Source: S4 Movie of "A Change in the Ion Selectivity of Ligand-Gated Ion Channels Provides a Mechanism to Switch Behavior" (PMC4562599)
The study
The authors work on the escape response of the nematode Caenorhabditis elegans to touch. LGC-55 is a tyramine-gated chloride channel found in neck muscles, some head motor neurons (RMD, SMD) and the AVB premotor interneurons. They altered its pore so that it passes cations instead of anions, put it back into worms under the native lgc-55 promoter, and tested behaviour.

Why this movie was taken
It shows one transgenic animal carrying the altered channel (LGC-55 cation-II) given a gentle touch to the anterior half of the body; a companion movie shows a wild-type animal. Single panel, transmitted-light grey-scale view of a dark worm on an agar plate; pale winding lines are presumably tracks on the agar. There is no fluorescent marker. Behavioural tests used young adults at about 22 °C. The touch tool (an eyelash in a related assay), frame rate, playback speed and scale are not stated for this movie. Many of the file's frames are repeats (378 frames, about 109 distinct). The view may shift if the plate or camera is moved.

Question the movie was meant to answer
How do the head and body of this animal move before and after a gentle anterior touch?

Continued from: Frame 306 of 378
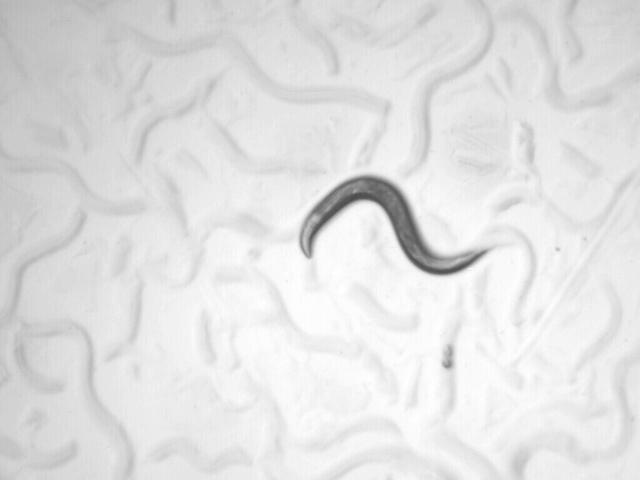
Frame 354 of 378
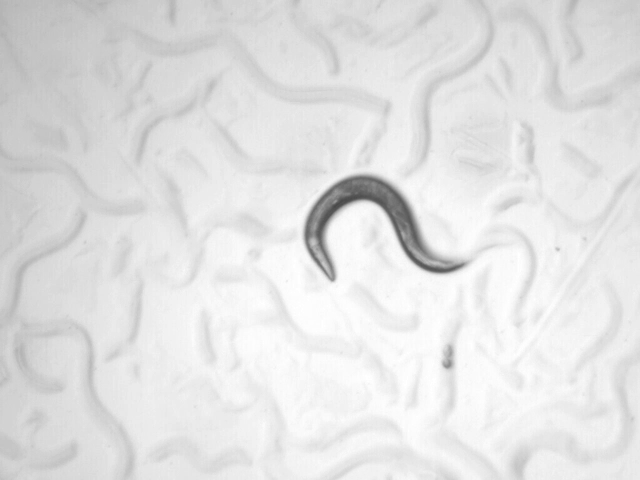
The worm continues crawling forward and is steering away from its pre-touch path. Its tail slips headward out of its track, while the crest of the large front bend stays put on the agar and more of the anterior body feeds round it. AVB and B-type motor neurons therefore probably now dominate.

The neck bend has deepened into an open hook, so muscles on its inner side are probably shortening more than those opposite. The nose straightens, curls sharply inward, then opens and pushes ahead. These foraging-like swings, probably driven by RMD and SMD on top of the sustained neck bend, further support recovered head control.

The deep bend now looks more like a turn than an ordinary forward wave. In wild type, long reversals often end in a tight omega turn, but here the nose stays clear of the body and then uncurls, so no closed omega has formed. This recovery alone cannot show how the altered LGC-55 acted during backing.

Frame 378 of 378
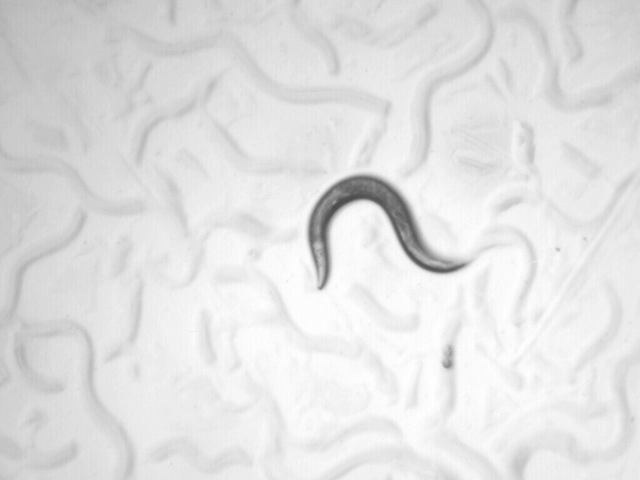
The worm has paused its forward crawl while the head reverses its bend. The nose swings steadily from the inner side of the neck bend to the outer side, and its tip ends with a slight curl of the opposite sign. The tail tip, the large front bend and the rear of the pharyngeal region barely move on the agar, so the nose's apparent gain is mostly unbending. Muscles on the outer side of the head are probably shortening as the inner ones relax, under RMD and SMD alternation, while B-type drive along the body is too weak to move it.

This weakens my reading of the deep bend as a turn: it opens without an omega, as in an ordinary head bend. The wild-type animal in the companion movie instead closes a full omega at the end of its reversal.

The active, full-length head now contrasts with the swing-free head during backing, which was shortened. That fits a temporary tyramine effect, and the shortening favours neck contraction over the relaxation expected in wild type. Whether the altered LGC-55 also broke up the reversal cannot be settled by one animal of each kind.

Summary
Touch neurons select between two opposed motor programmes: AVB with B-type motor neurons for forward crawling, and AVA with A-type motor neurons for backing. RMD, SMD and neck muscles swing the head. Here the altered LGC-55 should let tyramine excite AVB and the neck instead of inhibiting them.

- Frames 1–110: The worm crawled forward with active head bending. The hair crossed the body and then the head from about frame 98.
- Frames 110–174: The hair lay in focus across the rear of the pharyngeal region from about 114 to 126, and backing began as it lifted. The nose retreated along its groove and the tail formed a new bend. The head made no clear swings and became roughly 10–15% shorter.
- Frames 174–226: Backing slowed, then stopped by 178 after about 0.6 of a body length. The worm held its posture while the head lengthened again and slowly uncurled.
- Frames 226–258: A second, shorter backing bout (under a sixth of a body length) began without a visible second touch, then stopped. The head shortened and re-extended again.
- Frames 258–378: Head swings returned and the worm crawled forward in steps along a new path. The neck bent deeply, then began to unbend without a closed omega turn.

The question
Before touch, the head bent from side to side as the body crawled forward. After probable contact, the body backed (about 130–174), paused (178–226), backed briefly again and stopped (by 258), then moved forward with renewed head swings (by 306). During backing, the head trailed along the body's path, shortened and without clear swings; in the first pause it regained nearly all its length but stayed quiet.

The movie answers the question well for the body and fairly for the head. In the companion movie, the wild-type animal backs about one and a half body lengths without a pause, shows no clear head shortening, and closes an omega turn. The short, broken reversal and the shortened head therefore fit a channel that excites AVB and neck muscle. One animal of each kind does not prove that cause, and a nose tip fading in its groove may exaggerate the shortening.

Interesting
1. Interrupted reversal. Backing stopped and restarted before forward crawling (174–258), unlike the unbroken wild-type example. Tyramine could be exciting AVB while AVA remains active, or this could be an ordinary repeat reversal. The pattern is clear, the cause uncertain. Score pauses and reversal length in wild type, *lgc-55* mutants and tyramine-deficient cation animals, and image calcium in AVA and AVB.

2. Head shortening in step with backing. The head was shorter in both backing bouts and re-extended when backing stopped. In the light-stimulation companion movies, tyramine release leaves the wild-type neck long and tapered but makes the neck short and blunt with the altered channel. Neck co-contraction is the likeliest explanation, with moderate confidence because of focus. The head stayed quiet in the first pause even after re-extending, so low head motor drive may outlast the contraction. Measure head length at higher magnification with neck-muscle calcium, and express the channel only in muscle or only in neurons.

3. Deep neck bend without an omega. The worm hooked its neck, then opened it (306–378). Omega turns are less likely after short reversals (PMC3614513), so this may simply follow from the short backing; it could also be a large ordinary head bend. Confidence is low. Compare omega frequency across genotypes for reversals matched in length.

